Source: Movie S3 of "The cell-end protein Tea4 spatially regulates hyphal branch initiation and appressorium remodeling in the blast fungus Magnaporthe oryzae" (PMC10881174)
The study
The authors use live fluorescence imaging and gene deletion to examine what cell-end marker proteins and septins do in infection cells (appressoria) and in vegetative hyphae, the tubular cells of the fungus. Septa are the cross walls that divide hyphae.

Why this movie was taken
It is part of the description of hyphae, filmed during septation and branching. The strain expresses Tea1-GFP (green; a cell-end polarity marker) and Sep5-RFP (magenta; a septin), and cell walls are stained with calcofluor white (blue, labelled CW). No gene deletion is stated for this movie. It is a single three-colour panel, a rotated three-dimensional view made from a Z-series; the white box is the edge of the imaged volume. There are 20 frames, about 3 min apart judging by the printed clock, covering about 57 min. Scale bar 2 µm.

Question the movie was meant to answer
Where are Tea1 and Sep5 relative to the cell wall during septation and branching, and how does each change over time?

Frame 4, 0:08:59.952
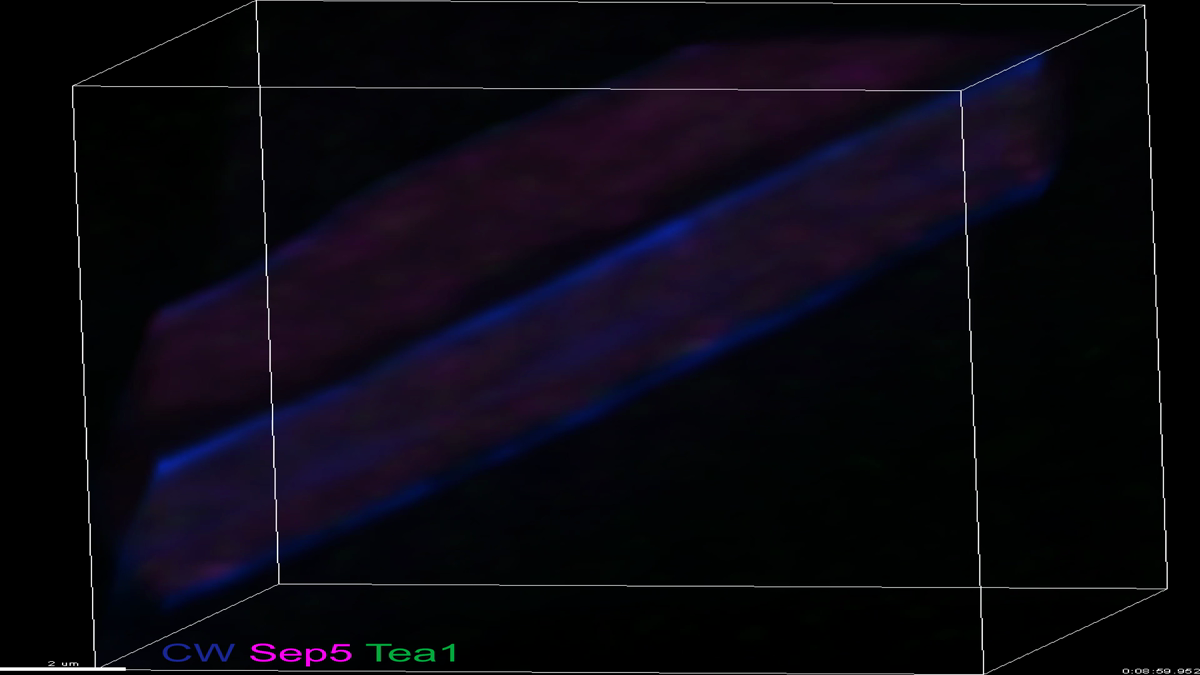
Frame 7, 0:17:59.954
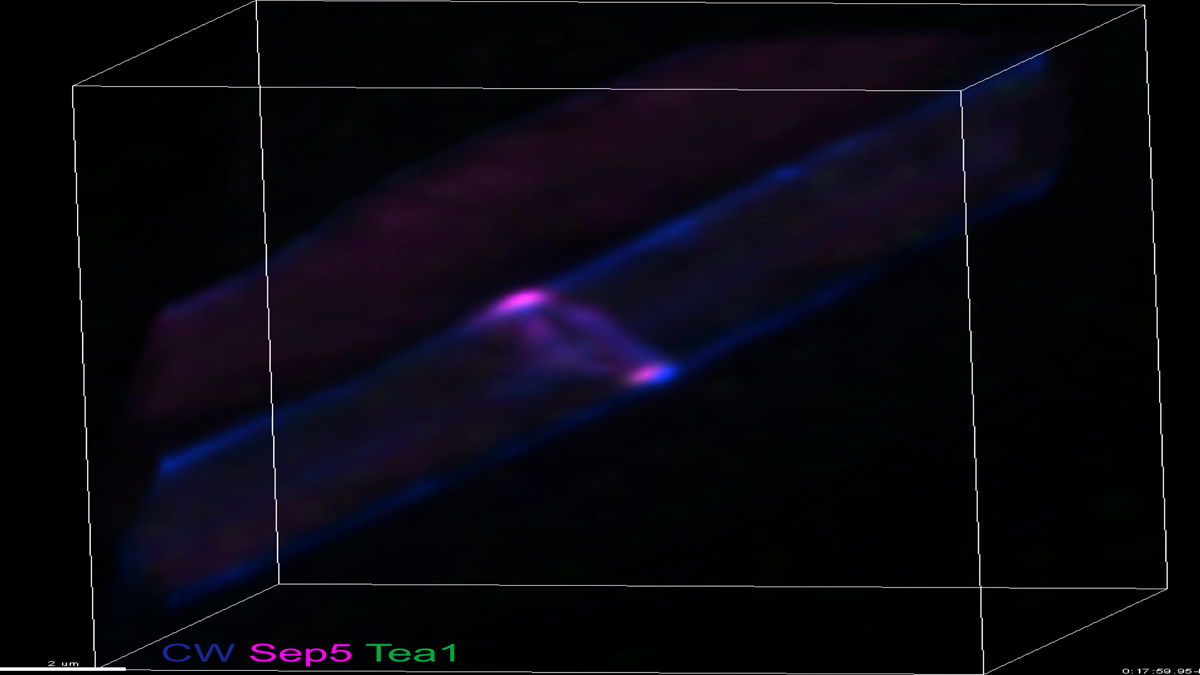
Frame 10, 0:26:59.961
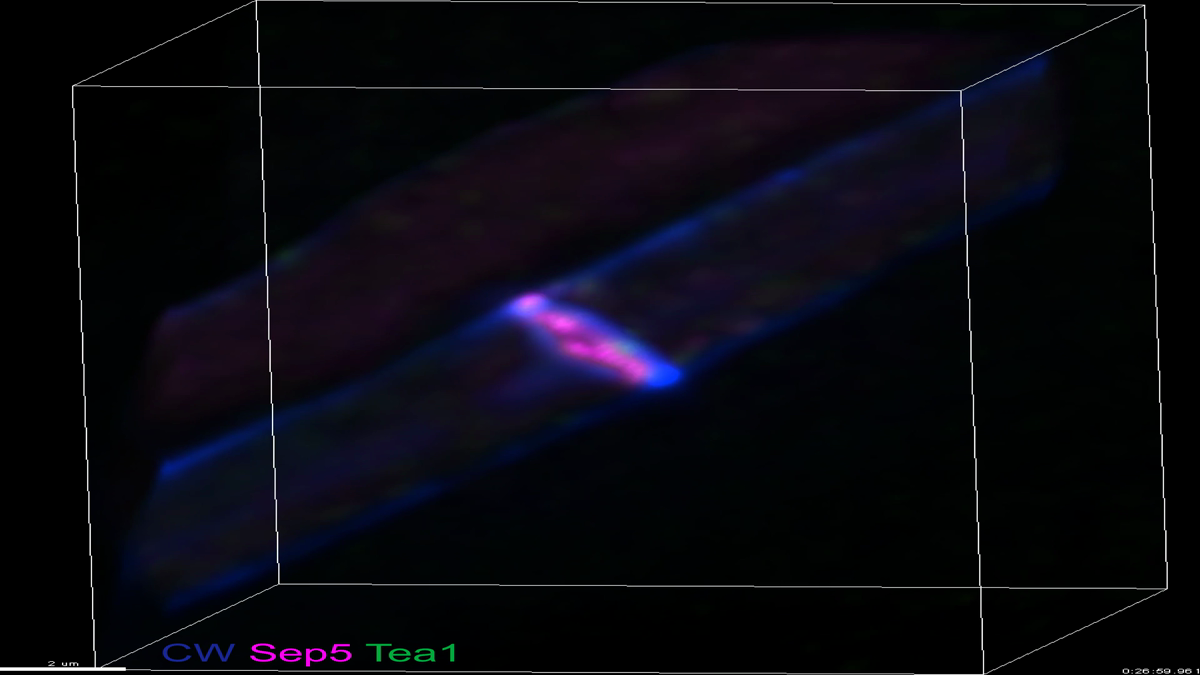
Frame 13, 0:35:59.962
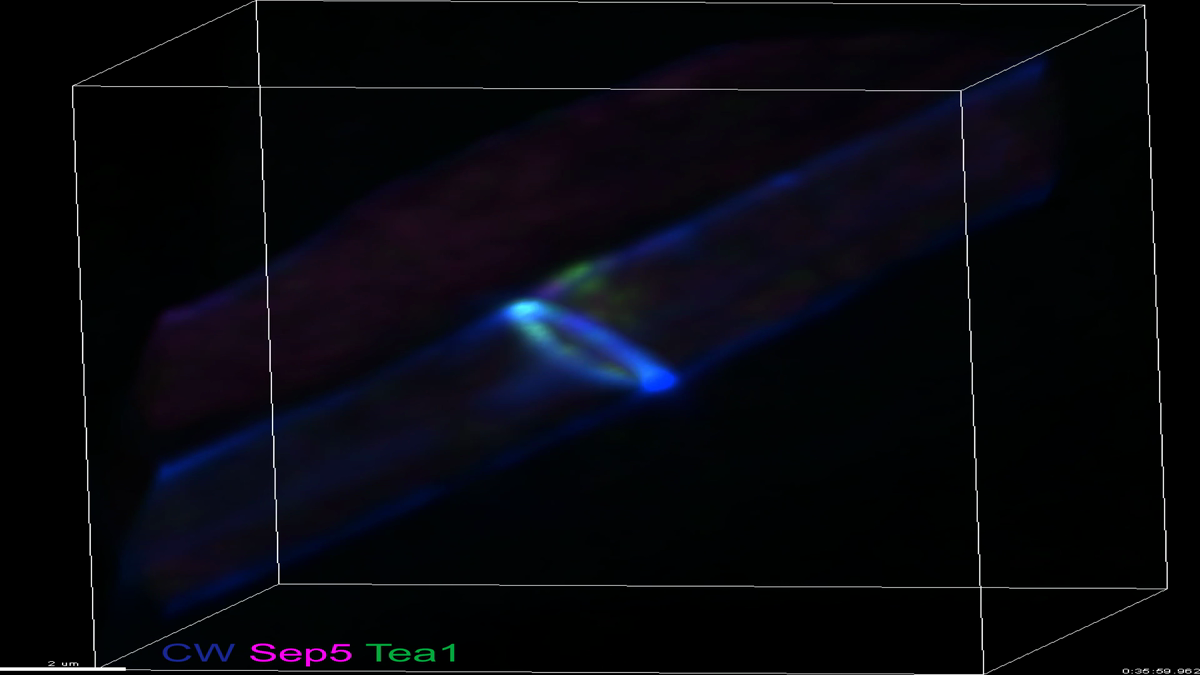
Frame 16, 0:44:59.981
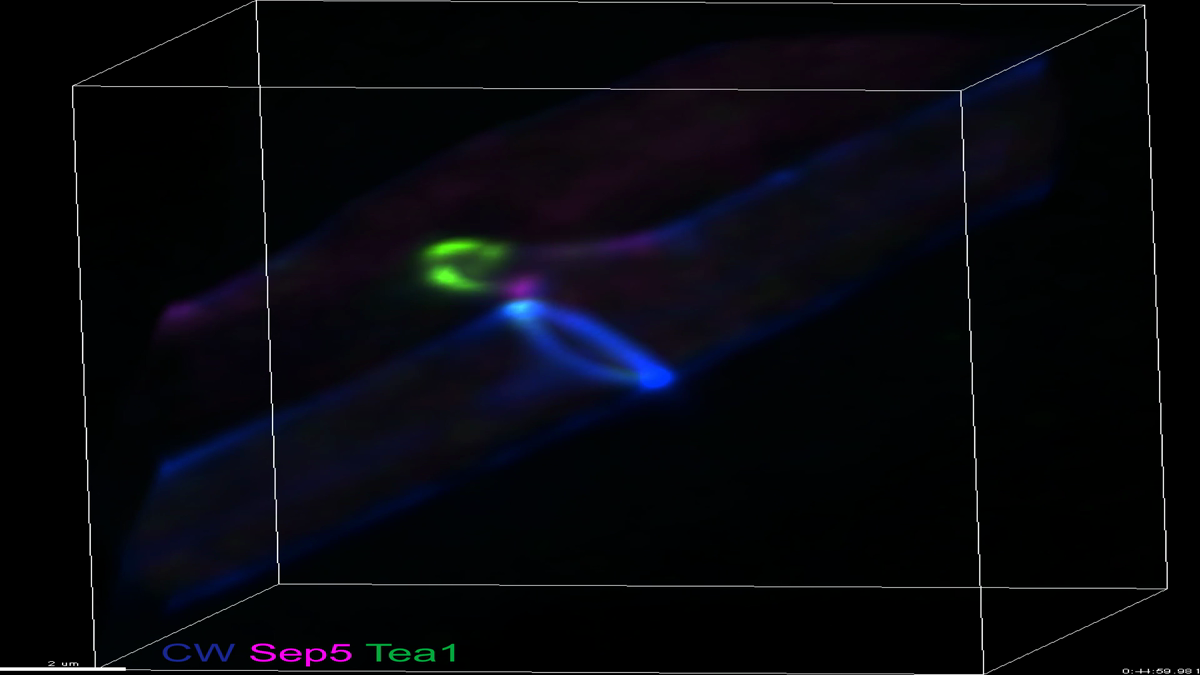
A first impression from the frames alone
Sep5 and Tea1 are recruited in opposite order at the septum and at the branch. Seen: at the septum Sep5 gathers at 12 to 15 min, and Tea1 is first distinct at 27 min as Sep5 nears the end of its stay. At the branch site a few micrometres away or less, Tea1 gathers at about 30 to 33 min and Sep5 becomes faintly visible beside it only around 36 min, then settles at the base as Tea1 moves off with the tip. Inference: no fixed Sep5-to-Tea1 hierarchy holds. Septins may prepare the septum for Tea1, while a Tea1 site or the curvature of the bulge may bring septins to the branch. Weak early Sep5 at the branch could have been missed against its cytoplasmic pool.

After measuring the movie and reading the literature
Septin leads slightly at septum, perhaps trails at branch
In one filmed rice-blast hypha the septin Sep5 reaches a new cross wall a few minutes before the polarity marker Tea1, while at the side branch that follows a clear septin collar appears one or two frames (3 to 6 min) after Tea1 gathers; a weak earlier septin signal and a second event in which both appear together mean a reversed order is not proven.

A reversed order is not established: the test it needs, unsaturated single channels over many branches, cannot be run on this file, and of two branches seen (one here, one in Fig. 3G) only one shows Tea1 clearly first.

A septin ring forms at a new cross wall, Tea1 joins it, the ring closes and leaves, and a branch soon grows beside the septum. The first reader proposed opposite arrival orders at the two places.

The septum half is right in direction but overstated. Sep5 appears at 12 min and is a bright ring at 15 min. The reader saw Tea1 only at 27 min because saturated magenta hides green. Green at the septum pole exceeds what wall dye gives (61-69) by 18 to 21 min. In Movie S2, with separate channels, Sep5 appears first at 2 of 3 septa and ties at the third; the half-maximum times tie at 3 of 3, and Tea1 peaks before Sep5 at 3 of 3. Septins therefore lead by about one frame at onset, and by other criteria not at all.

The branch half holds for the visible collar at the one filmed branch. Tea1 in the wall patch rises from 9-16 to 49 at 33 min and 76 at 36 min. Sep5 at the septum-side neck rises at 36 min (32, from 9) and at the far shoulder at 39 min (27, from 14), then strengthens as Tea1 leaves with the tip. Three readings go the other way: Sep5 in the Tea1 patch is already 25 at 33 min (controls 11-14); it is about 31 at 27 min, beside the saturated disc; and in Fig. 3G both appear together at 46 min by eye.

One further detail: at 12 min the first septin collar lies about 1 µm from the eventual septum, on the wall that later branches, without visible drift. Because it spans both walls and is gone from there by 15 min, I take it as a ring precursor; this too is one event.

The best reading is two successive septin assemblies, one for division and one for the branch neck, with Tea1 concentrating at the future tip. Whether curvature or Tea1 recruits septins is untested here. The paper already says both proteins are present before branching and then separate, and its model has septins scaffolding Tea1 at septa and 'also assembling' where Tea1 relocates. Septins at curved branch bases are known. What remains is a small timing contrast from one hypha; 'no fixed hierarchy' does not follow from it.

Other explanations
1. Simultaneous arrival at the branch, with early Sep5 hidden by display scaling and its cytoplasmic pool (about 30%). For: Sep5 25 at frame 12 against controls 11-14; Fig. 3G shows both at 46 min; text says both localise before branching. Against: shoulder Sep5 is flat to frame 13 while patch Tea1 is already 3-5 times baseline.
2. Septins mark the branch site first (about 10%). For: the 12 min Sep5 collar lies on the future branch wall before Tea1, and Sep5 rises there at frame 10. Against: the 12 min collar also spans the opposite wall and the patch is back to 19 by 15 min; the frame 10 rise adjoins a saturated disc. A ring precursor that condenses or shifts fits better, but only one event was seen.
3. The reader's long septum lag is due to colour mixing and clipping (about 90%). For: CW feeds green, and magenta masks it; Movie S2, with separate channels, gives 3 min or less. Against: this septum may still be slower than those in S2 (Tea1 certain only at 21 min).
4. Two independent septin assemblies rather than one pathway run backwards. This is compatible with the best explanation: in Ashbya, loss of Gin4 or Elm1 removes mid-cell rings but not branch-point rings (cited in PMC3653863). Not tested in this fungus here.

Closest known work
NEAREST: PMC10881174 (source, opened): same proteins, same events and a model already placing septins with Tea1 at septa and 'also' at the branch. Left as new: only the stated contrast in timing, from one branch.
PMC13679648 (opened by keyword): in Arthrobotrys, septins sit at curved branch bases; Tea1 concentrates at cortical sites before invasive hyphae emerge. Same tip/base division; no septum-versus-branch order in the passages read.
PMC3653863 (opened by keyword): cites septins at septa and emerging branches, and branch-point rings separable from mid-cell rings in Ashbya. No Tea1 timing.
PMC5380669 (opened by keyword): review; septins detect curvature and limit extra outgrowths.
PMC3730058 (not opened, abstract opening): budding-yeast septins are recruited to the polarisation site by Cdc42-GTP; polarity first, septin second, in another organism.
PMC10287680 (not opened): septins and polarity proteins in Coprinopsis hyphae; order unknown to me.

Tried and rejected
Raw red and green channels as sole evidence: rejected, because Tea1 colour carries red (tip about 77 R per 213 G) and CW carries green. Tea1-to-red leakage varied 0.30-0.45: order unchanged, and so is the contrary weak Sep5 at frame 12. Drift as cause of the 12 min displacement: frame correlation gave unreliable jumps of up to 46 px between frames; the fixed wall mark in the kymograph is the evidence against drift. The 12 min collar and frame 10 rise as early branch septin: judged likely ring precursor and spill, not excluded. Fig. 3G could not be measured numerically (file not available to scripts), so it is by eye.

